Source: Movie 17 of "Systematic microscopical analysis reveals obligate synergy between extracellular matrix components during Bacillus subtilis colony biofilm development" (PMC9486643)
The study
The authors film B. subtilis colony biofilms on agar, from deposited founder cells to mature colonies, and compare strain NCIB 3610 with mutants lacking extracellular matrix genes.

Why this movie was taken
It illustrates how motion near the biofilm edge was measured. Constitutively GFP-expressing cells (grey-white here) were mixed 1 in 5 with non-fluorescent cells for contrast. The strain is not labelled; it is probably NCIB 3610. The colony interior lies to the left, bare agar to the right. Two manually marked features are tracked (yellow and magenta circles and lines). The vertical blue-green line marks the detected outer edge; green arrows show s, the step between time points, and d, the distance to the edge. Confocal imaging, 10x objective, one image every 10 min, beginning about 10.5 h after deposition in this experiment; 1024 pixels span about 890 µm. No clock is printed.

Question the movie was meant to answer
How do individual features in the biomass move over time, in step size, direction and position relative to the edge?

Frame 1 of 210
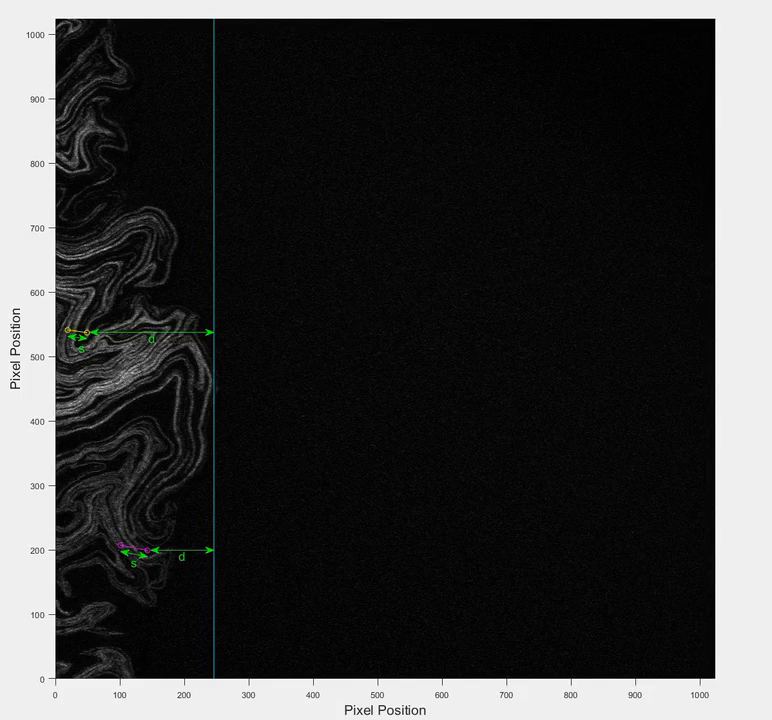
A young *Bacillus subtilis* biofilm is spreading over agar as a thin sheet of cell chains. In this species, daughter cells that fail to separate after division stay linked end to end, so each lineage forms a long filament. Every cell in it elongates, so the filament lengthens along its whole length; confined by neighbours and by friction with the agar, it probably buckles into folds that push outward. In other work, chaining is co-regulated with the matrix of exopolysaccharide and TasA fibres that binds the biomass together.

Here, GFP-expressing lineages form continuous strands, bundled in parallel inside the colony and turning back in hairpin loops at the margin, as expected if chains advance as folds rather than by free tips. Dark gaps between strands probably hold non-fluorescent chains, so the true front may be smoother than these lobes; the edge line touches only the foremost loop.

The tracking asks how growth becomes movement. Both marked features step mainly outward, about 26 µm for the one roughly 170 µm behind the edge and 36 µm for the one roughly 90 µm behind. Motion may therefore be faster near the front, where growth from behind adds up and resistance is low, but two features cannot establish that.

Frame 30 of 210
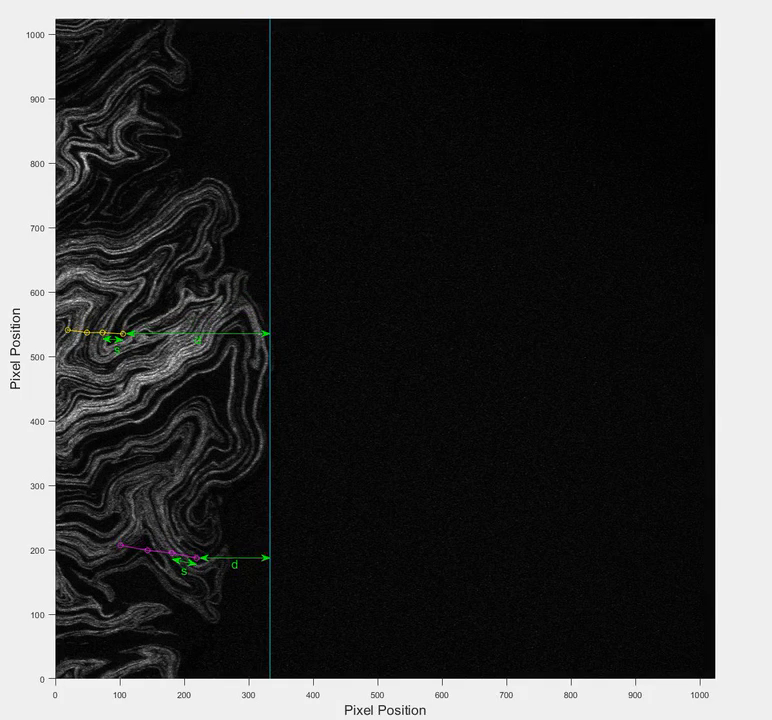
The sheet is stretching as it advances: growth is spread through the biomass, and the rim has not simply added new cells. Over two tracked steps the edge moved about 76 µm, the feature nearer the front about 66 µm and the deeper one about 49 µm. Their distances to the edge therefore rose, from about 90 to 100 µm and from about 171 to 198 µm. A front pushed by growth all along the chains would do this, because each region also carries the elongation of cells behind it. This supports the earlier suggestion of faster motion near the front, still from only two features.

The chains keep their neighbours and the same hairpins remain recognisable, carried outward and enlarged, so cells are displaced together with little mixing. Neighbouring lobes also spread along the margin, and the dark region inside the leading fold widens, probably because non-fluorescent chains there are growing too. If tracked points are 10 min apart, this 12–16% stretch is plausible for elongating, dividing cells without motility.

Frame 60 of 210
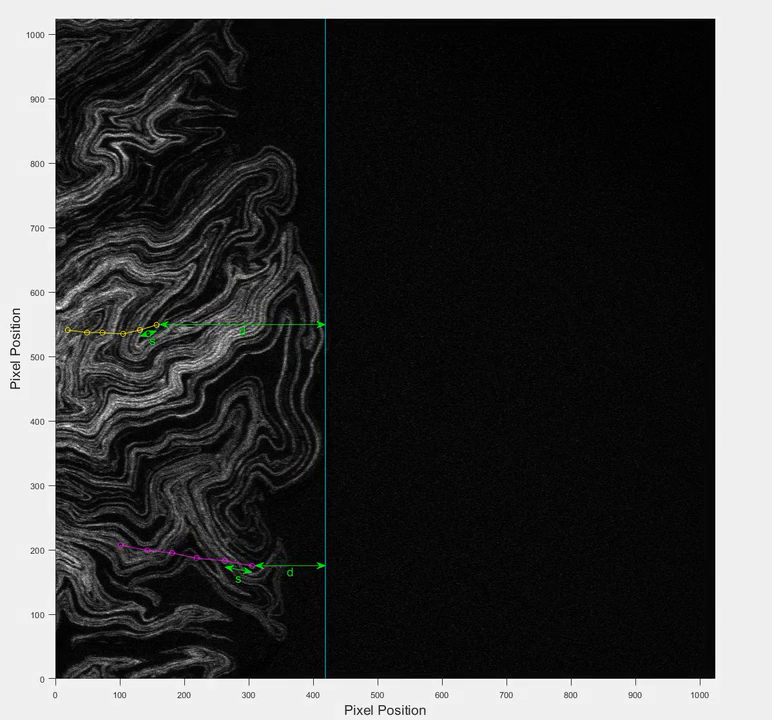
The sheet keeps advancing by internal growth, and outward speed builds gradually from the interior to the rim. Over two steps the edge moved about 74 µm and the feature nearer the front about 75 µm, while the deeper feature moved about 46 µm and fell from 198 to 227 µm behind. The rest of the sheet behaves the same way: biomass in the outermost 60 µm moved about 74 µm, against 65 µm at 120–180 µm depth and 51 µm at 240–300 µm. Those speeds match the previous interval at equal depth.

The front feature's distance to the edge line stayed near 98 µm, but the line is set by a different lobe. In its own lobe the rim still pulled ahead slightly, from about 41 to 46 µm, so stretching continues there while this lobe gains on the leading fold.

Cells are also spreading sideways: the deeper track turns toward the upper lobe as the front feature drifts the other way, separating them by about 23 µm along the margin. Behind the leading fold, chain bundles that were gently wavy now bend in sharper steps. This favours buckling, probably because elongating filaments are compressed lengthwise by resistance ahead, with growth of their neighbours adding sideways push.

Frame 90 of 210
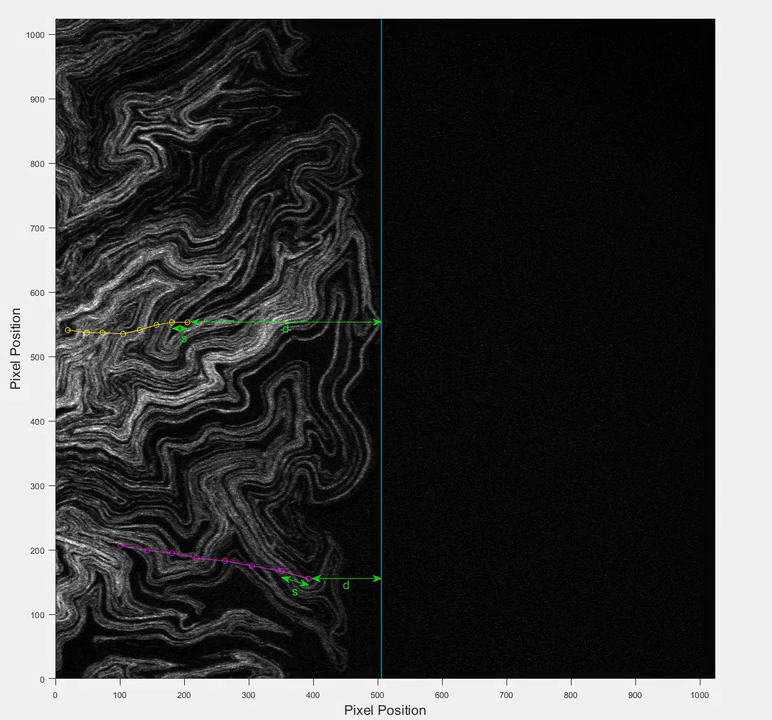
The biofilm front advances at a nearly constant speed while each patch of biomass slows as the front leaves it behind. Over two steps the edge and the front feature each advanced about 76 µm; the deeper feature moved about 42 µm and is now about 262 µm behind. At any given depth the sheet as a whole moves as fast as before, about 72 µm in the outermost 60 µm and 50 µm at 240–300 µm. The growing zone is therefore wide and probably travels with the front. More than half of the front's speed is still present behind the deeper feature, so much of the push comes from further inside.

The front is also evening out. The rim of the front feature's lobe moved about 80 µm, a little more than the feature itself, and the upper lobe closed from about 36 to 24 µm behind the edge. Marginal chains lie mostly along the rim, so their elongation probably spreads it sideways: the leading fold lengthened by roughly 13% along the margin. Its strands bend more, and bundles behind keep their zigzags, consistent with continued buckling.

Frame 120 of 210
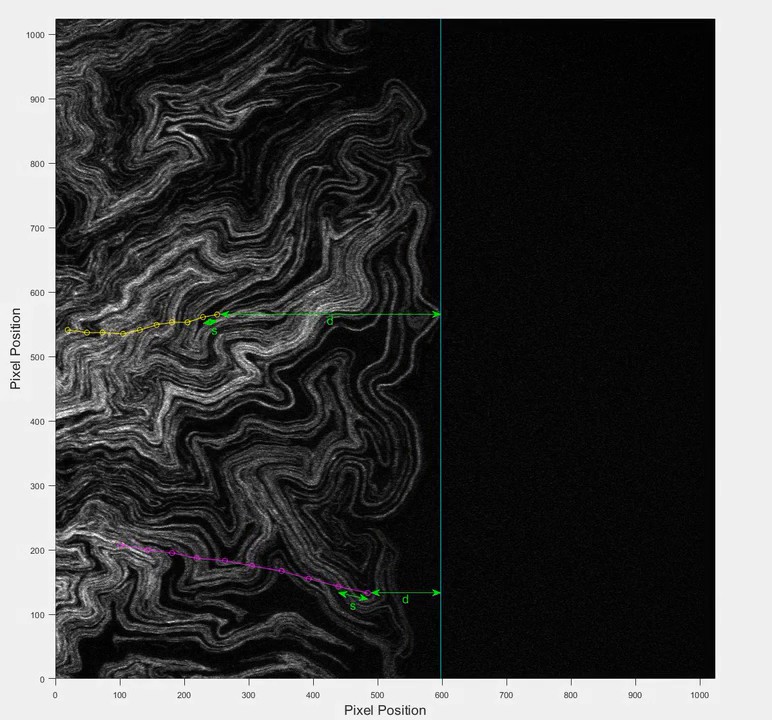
The biofilm is still pushed outward from deep within. Over two steps the edge advanced about 80 µm and the front feature about 82 µm, still near 98 µm behind, while the deeper feature moved about 41 µm and now lies about 300 µm behind. If the biomass moves as one pushed sheet, about half the edge speed arises behind that feature. The rest builds up gradually toward the rim: across the sheet, biomass moved about 51 µm at 240–300 µm depth, 65 µm at 120–180 µm and 75 µm in the outermost 60 µm.

Outward stretch is thus spread through the whole belt, about 5–6% per step behind the outer zone and about 4% within it, where sideways spreading is strongest. The deeper feature sits in one of the slowest patches for its depth, so local resistance may add to its lag. The features separated by another 30 µm along the margin, and the leading fold's inward notch sharpened. Bundles further back fold more tightly, as expected if chains elongate faster than the slow interior can move outward. Neighbouring strands remain together.

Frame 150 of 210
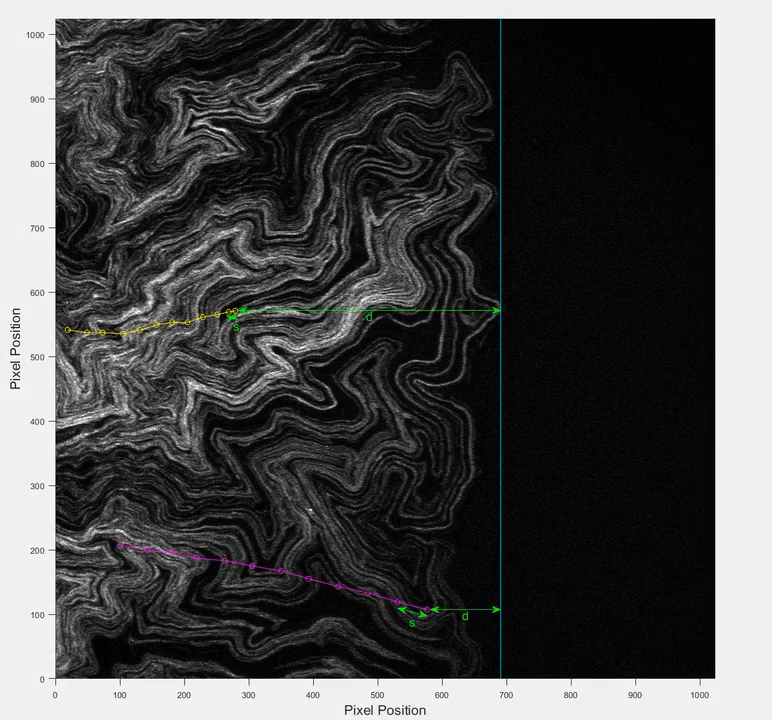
The front is still driven by a wide growing belt, and the marked deep fold now lags behind most biomass at its own depth. Over two steps the edge advanced about 80 µm and the front feature about 83 µm, staying 98 µm behind, but the deeper feature moved only about 24 µm, down from 41, and now lies about 358 µm behind. Elsewhere at 300–360 µm depth the sheet moved about 42 µm, only slightly less than before, and the upper lobe about 45 µm. Half of the edge speed is therefore still present at this depth, and the slowing is partly local. Chains around the mark moved about 31 µm, so hand placement also exaggerates it.

Stronger resistance or weaker growth in this patch could explain the lag; nutrient or oxygen depletion, or growth diverted into thickness, remain possible causes of the general slowing with depth. Lagging lobes keep catching up: the upper lobe is now nearly level with the leading fold. Between the slow interior and fast front, chain bundles still bend more tightly, probably because their elongation exceeds the outward room available.

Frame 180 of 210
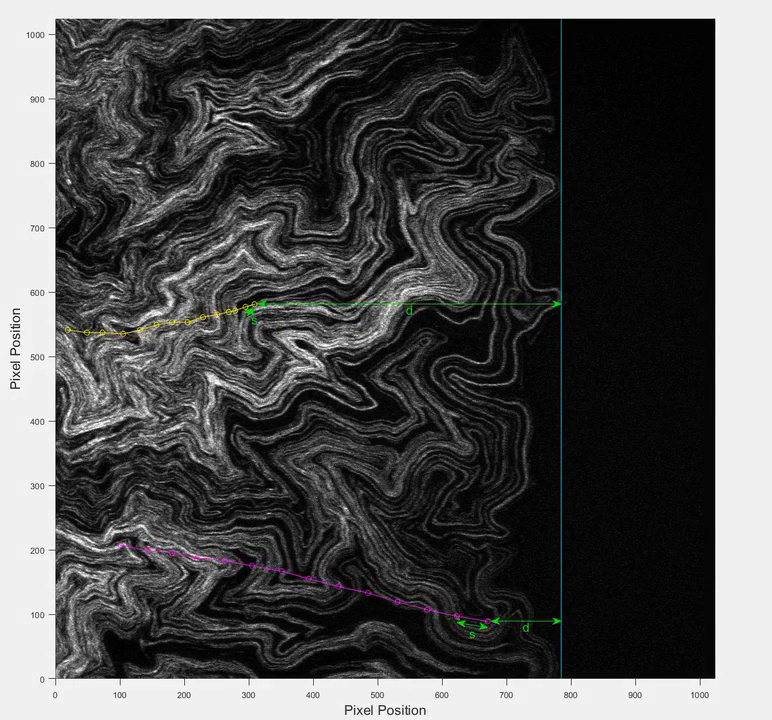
The growing belt keeps a nearly constant front speed, while the deeper biomass slows as the front moves away from it. Over two steps the edge advanced about 81 µm and the front feature about 83 µm, still near 98 µm behind; the deeper feature moved about 27 µm and now lies about 413 µm behind. The chains around it moved about 25 µm, less than the 31 µm of the last interval, so this patch is still slowing smoothly.

A hairpin between the two features, roughly 240 µm behind the edge, advanced about 55 µm. Outward speed therefore builds gradually across the belt, consistent with chain elongation spread through it. Speed also differs between places at equal depth: biomass as deep as the slow feature moved about 37 µm in the upper lobe and up to 47 µm near the front feature's lobe, so depth alone does not set speed.

The free lip of the front feature's lobe is surging: it advanced about 100 µm and drew nearly level with the edge, which it trailed by about 25 µm before. The rim just ahead of the marked feature has curled into a new hook, so chains there are extending faster than they can spread straight. The zigzag bundle ahead of the slow feature folds more tightly, consistent with continued compression by chain growth.

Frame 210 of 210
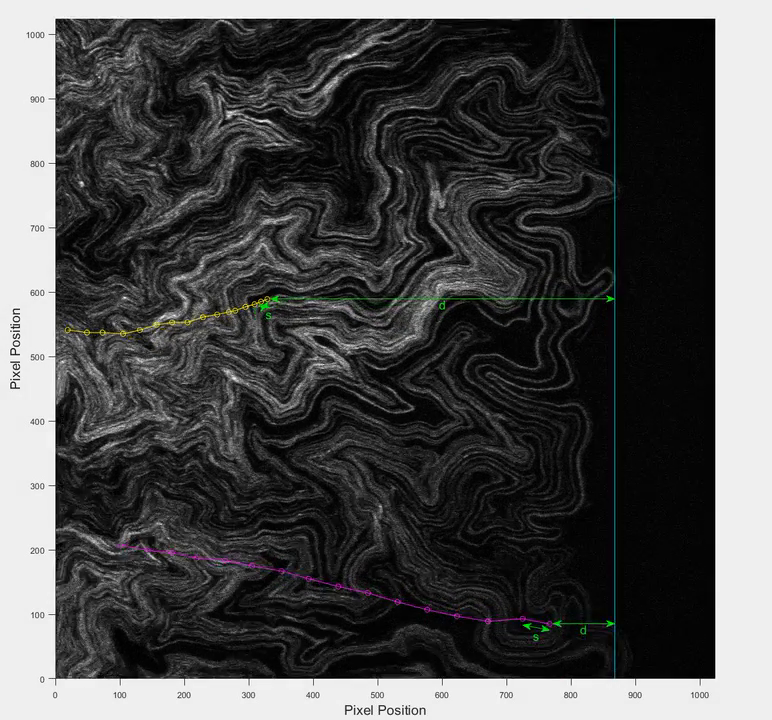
The biofilm front holds its pace, but the lead passes to another lobe, while the belt leaves more of the older biomass behind. The lip of the front feature's lobe advanced about 100 µm over two steps and now extends about 24 µm beyond the marked edge; the upper lobe has crossed it slightly too. The front feature's distance to that line fell from 98 to about 88 µm, but this is not a gain on the front: the lip of its own lobe now reaches about 114 µm ahead of it, against about 95 before. The line follows the old leading fold and misses the faint new lead.

The front feature advanced about 83 µm, as before, but the deep feature moved only about 17 µm and is now about 468 µm behind. The slowdown reaches beyond one mark: the intermediate hairpin slowed from 55 to 49 µm, and compared at equal depth, biomass 300–420 µm behind the edge moved about 7% less than in the previous interval. The outermost 60 µm moved about 72 µm, only slightly less. So the interior now slows with time as well as with depth.

Chains still travel outward with their neighbours and remain folded. Together the tracks suggest that elongation through a wide outer belt sustains the advance; depleted nutrients or growth into thickness may slow the interior.

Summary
This biofilm expands because linked *B. subtilis* cells probably elongate throughout a wide outer belt, pushing chain folds over the agar; loops of bundled chains that push themselves outward are known from sliding colonies (PMC4403855). If tracked points are 10 min apart, the movie covers about 2.3 h, from about 10.5 to 13 h after deposition. The marked edge advanced about 540 µm, mostly 37–41 µm per step (almost 4 µm/min). Outward speed builds smoothly with nearness to the edge: averaged over the sheet, about 37 µm per step in the outermost 60 µm, 32 at 120–180 µm, 25 at 240–300 µm and 16 beyond 400 µm. This profile travelled with the front and hardly changed until about frame 120; afterwards biomass deeper than about 250 µm slowed by roughly a sixth to a quarter at equal depth. The front feature kept near the edge, while the deeper one slowed from about 26 to 9 µm per step, faster than the rest of the sheet at its depth. Lagging lobes caught up, and by frames 195–210 the lip of the front feature's lobe had overtaken the leading fold. Chains kept their neighbours while their bends sharpened. Nutrient depletion or thickening may explain the interior slowdown; neither was measured.

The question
The movie answers clearly for these two features, and the surrounding texture extends the answer to the whole sheet. The front feature began about 90 µm behind the edge, took steps of roughly 36–42 µm for most of the movie, and stayed about 98 µm behind (frames 30–180); its apparent gain at the end comes from an edge line that misses the new leading lip. The deeper feature fell from about 170 to 468 µm behind as its steps shortened (frames 1–210). Both moved mainly outward, about 10° to opposite sides of the outward direction. Step size falls with distance from the edge. Depth and time change together in the deep track, but at a fixed depth the sheet's speed was nearly constant for the first half, so depth is the main factor and time adds a later, smaller slowdown. The deep feature lies in one of the slowest patches at its depth, so it overstates the trend: at frame 210 it moved at about a quarter of edge speed, the sheet at that depth at about a third. One field, hand marking and a straight edge line limit generalisation.

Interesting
1. Chain bundles that were gently wavy became tight zigzags (frames 60–210). This could be buckling under growth-generated compression; in other work, friction with agar makes growing chains buckle (PMC6533293). I am fairly confident of the folding, moderately of the cause. Mutants lacking *epsH* or *bslA*, filmed the same way in this study, also fold, so neither gene is essential for it. Test: compare fold wavelength and amplitude between strains, in cells whose daughters separate, and on agar with different friction.

2. The features moved about 140 µm further apart along the margin, an increase of roughly 50%. Sideways spreading was strongest in the outer 120 µm early on, about 4–5% per step, and faded to 1–2% as the front straightened (frames 165–210), while outward stretch stayed near 4–6% per step through most of the belt. Rim-parallel chains may turn growth sideways until neighbouring lobes fill the gaps. I am moderately confident. Test: map strain and chain orientation across the whole sheet, with z-stacks to measure thickening.

3. Lobes exchanged the lead: the lip of the front feature's lobe trailed by about 55 µm at frame 60 and led by about 24 µm at frame 210, while a shallow notch in the former leading fold became a deep infolding (frames 120–210). Resistance or growth may vary locally, but non-fluorescent chains could fill the notch and the gaps, so I am unsure of the cause. Test: label both populations and track many features per lobe.

